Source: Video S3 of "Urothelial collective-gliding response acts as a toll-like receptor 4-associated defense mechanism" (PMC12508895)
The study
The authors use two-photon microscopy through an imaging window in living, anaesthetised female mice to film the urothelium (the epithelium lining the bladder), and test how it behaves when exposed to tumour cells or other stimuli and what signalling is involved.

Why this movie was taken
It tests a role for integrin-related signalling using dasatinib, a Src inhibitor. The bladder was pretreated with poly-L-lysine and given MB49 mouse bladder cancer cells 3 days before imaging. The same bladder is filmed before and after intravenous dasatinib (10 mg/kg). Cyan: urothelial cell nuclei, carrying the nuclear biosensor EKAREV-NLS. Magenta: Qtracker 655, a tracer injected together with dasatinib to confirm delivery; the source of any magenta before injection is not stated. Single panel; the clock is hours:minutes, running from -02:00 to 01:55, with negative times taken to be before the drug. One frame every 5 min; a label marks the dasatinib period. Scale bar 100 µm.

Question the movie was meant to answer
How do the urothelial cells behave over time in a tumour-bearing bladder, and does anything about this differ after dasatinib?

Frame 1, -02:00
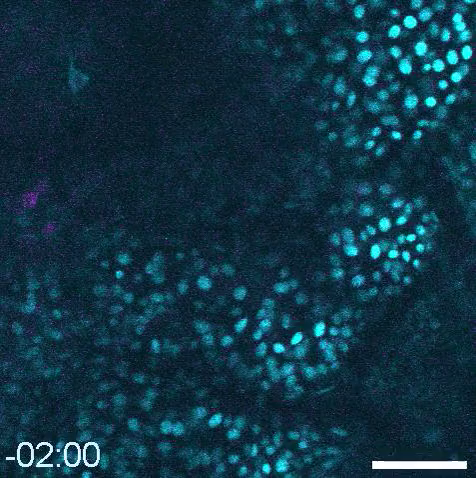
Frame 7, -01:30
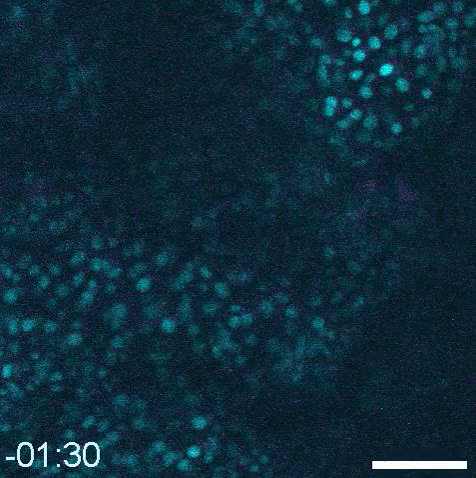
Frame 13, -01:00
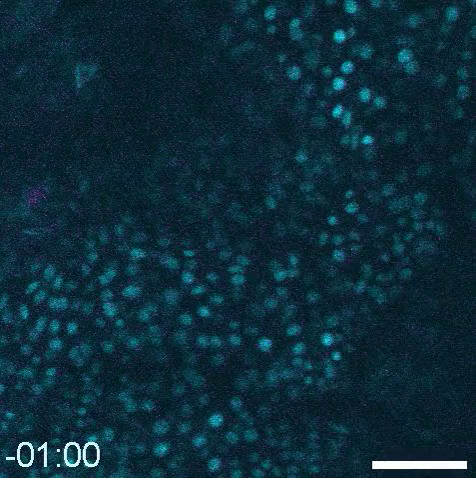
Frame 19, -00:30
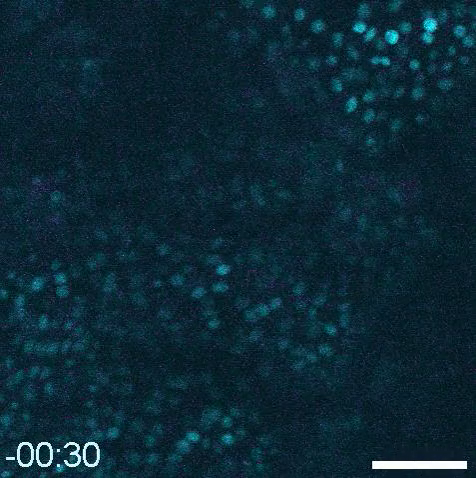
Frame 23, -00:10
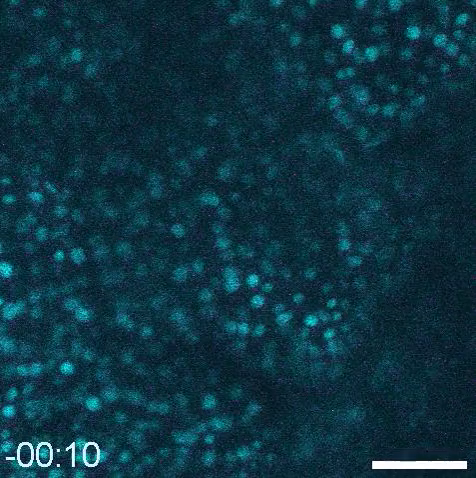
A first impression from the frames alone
The urothelium flows fast, directionally and persistently for two hours with no visible wound edge. Seen: recognisable nuclei in regions hundreds of micrometres apart travel in one shared direction at about 100 µm per hour, while a flattened nucleus and autofluorescent patches nearby barely move. No free edge, gap or leader row is visible in the field. Known: the urothelium normally renews slowly, and superficial damage from polycations is generally repaired well before three days. Inference: an intact, stratified lining has become a long-range migrating sheet. A lasting cue, possibly tumour cells outside the field, may set its direction. Poly-L-lysine, the imaging window or passive pulling could also contribute.

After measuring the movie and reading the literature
Bladder lining glides as one sheet near tumours
In one living mouse bladder carrying tumour cells, the lining visible in the film slides in one direction at roughly 100 µm per hour with no wound edge in view, and is still from the first frames after dasatinib injection; this sliding is the main discovery of the paper the film comes from.

First, what could not be tested: the cause of the flow, its direction cue, and any defect outside this single 500 µm plane. The movie also has no vehicle-injection control, and the drug, injection and a refocus fall at the same seam.

What is seen is firm. Before dasatinib the urothelium in view moves as one sheet: 1,784 of 1,796 matched windows go down-left, and 23 of 23 step medians agree (21 clearly both down and left). Net speed is 99 µm/h over frames 1-20, with the upper island, left band and centre at 85, 105 and 98 µm/h. The speed fluctuates, with dips to 38-46 µm/h. Single nuclei followed by eye agree. After the drug 0 of 23 step medians reach 2 px. The triangular nucleus barely moves over the first eight frames and later creeps the other way, so stage drift is not the cause.

Two of two other MB49 movies show directed flow and the one poly-L-lysine control does not. In Video S1 the urothelium moves 69 µm while tumour cells in the same frames move 8 µm. There the flow fades in the last half hour, so two-hour persistence is not universal.

The best explanation is active gliding that needs Src and FAK signalling and is provoked by tumour-cell exposure. This is the source paper's central claim. It shows stationary endothelial nuclei and directional tracks, no dependence on distance from tumour, induction without poly-L-lysine, transfer by urine, and slowing by oral dasatinib against vehicle, which covers the control missing from this film. Blocking TLR4 signalling also slows it. The first reader's core inference is right; the direction cue and the suggestion of an intact lining beyond the field stay untested, hence 'partly supported'.

Results that fit less well: Figure 2B plots 35-43 µm/h before dasatinib while this film gives 97-99 µm/h; nearest-spot linking lowers my figure only to 62-94. I could not settle whether scale or averaging explains it. The two landmarks drift 20-30 µm against the sheet and by unequal amounts; substrate pushed backward is possible, but drift or refocusing explains it equally well, and no recoil follows.

Of other papers opened, skin scratch wounds show basal cells moving at about 3 µm/h toward a wound, and the same laboratory's bladder imaging concerned stretch. The finding is real and already published in the source.

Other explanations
Stage or bladder drift (about 1%): landmarks and, in Video S1, MB49 cells do not share the motion.
Poly-L-lysine damage repair (about 2%): control film is still; MB49 without PLL gives flow. For: none measured.
Passive pulling, window or filling (about 2%): same set-up is still in the control, and oral dasatinib, given well away from the injection seam, slows it. The intravenous film alone cannot exclude it.
Repair of a defect outside the field, or at the tumour margin (about 5%): no test here. Against: speed does not depend on distance from tumour. Figure 2A shows a radial pattern in another bladder, so direction differs between bladders and a local source is possible.

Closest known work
PMC12508895 (opened; the source): same film, same claim, with controls; only the plotted mean speed differs from mine. Nothing is left as new in the main finding.
PMC5112504 (opened, a check, passages): same laboratory and intravital bladder ERK biosensor; concerns stretch and ATP; the passages returned for 'migrat' and 'collective' do not describe sheet movement.
PMC7723264 (opened, a check, passages): mouse skin scratch wounds; basal cells move toward a wound at a median 0.05 µm/min (about 3 µm/h) while exchanging neighbours; needs a wound and is far slower.
PMC5099008 (abstract only): directed migration in adult corneal epithelium, different tissue and cue.
The source cites its own earlier wounded-bladder study (its reference 14) for sheet-like gliding; not opened.

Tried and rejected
Drift: landmarks and MB49 cells in Video S1 reject it. Repeated frames: none; a jump at 21->22. Blind measurement: rejected by the artificial-shift check. Mis-linking as the whole reason for the paper's lower speed: not enough. Synchronous speed changes across regions (r 0.94-0.97): not claimed, since frame-wide jitter also gives them. Peak-finding of landmarks was too noisy and was replaced by template matching.

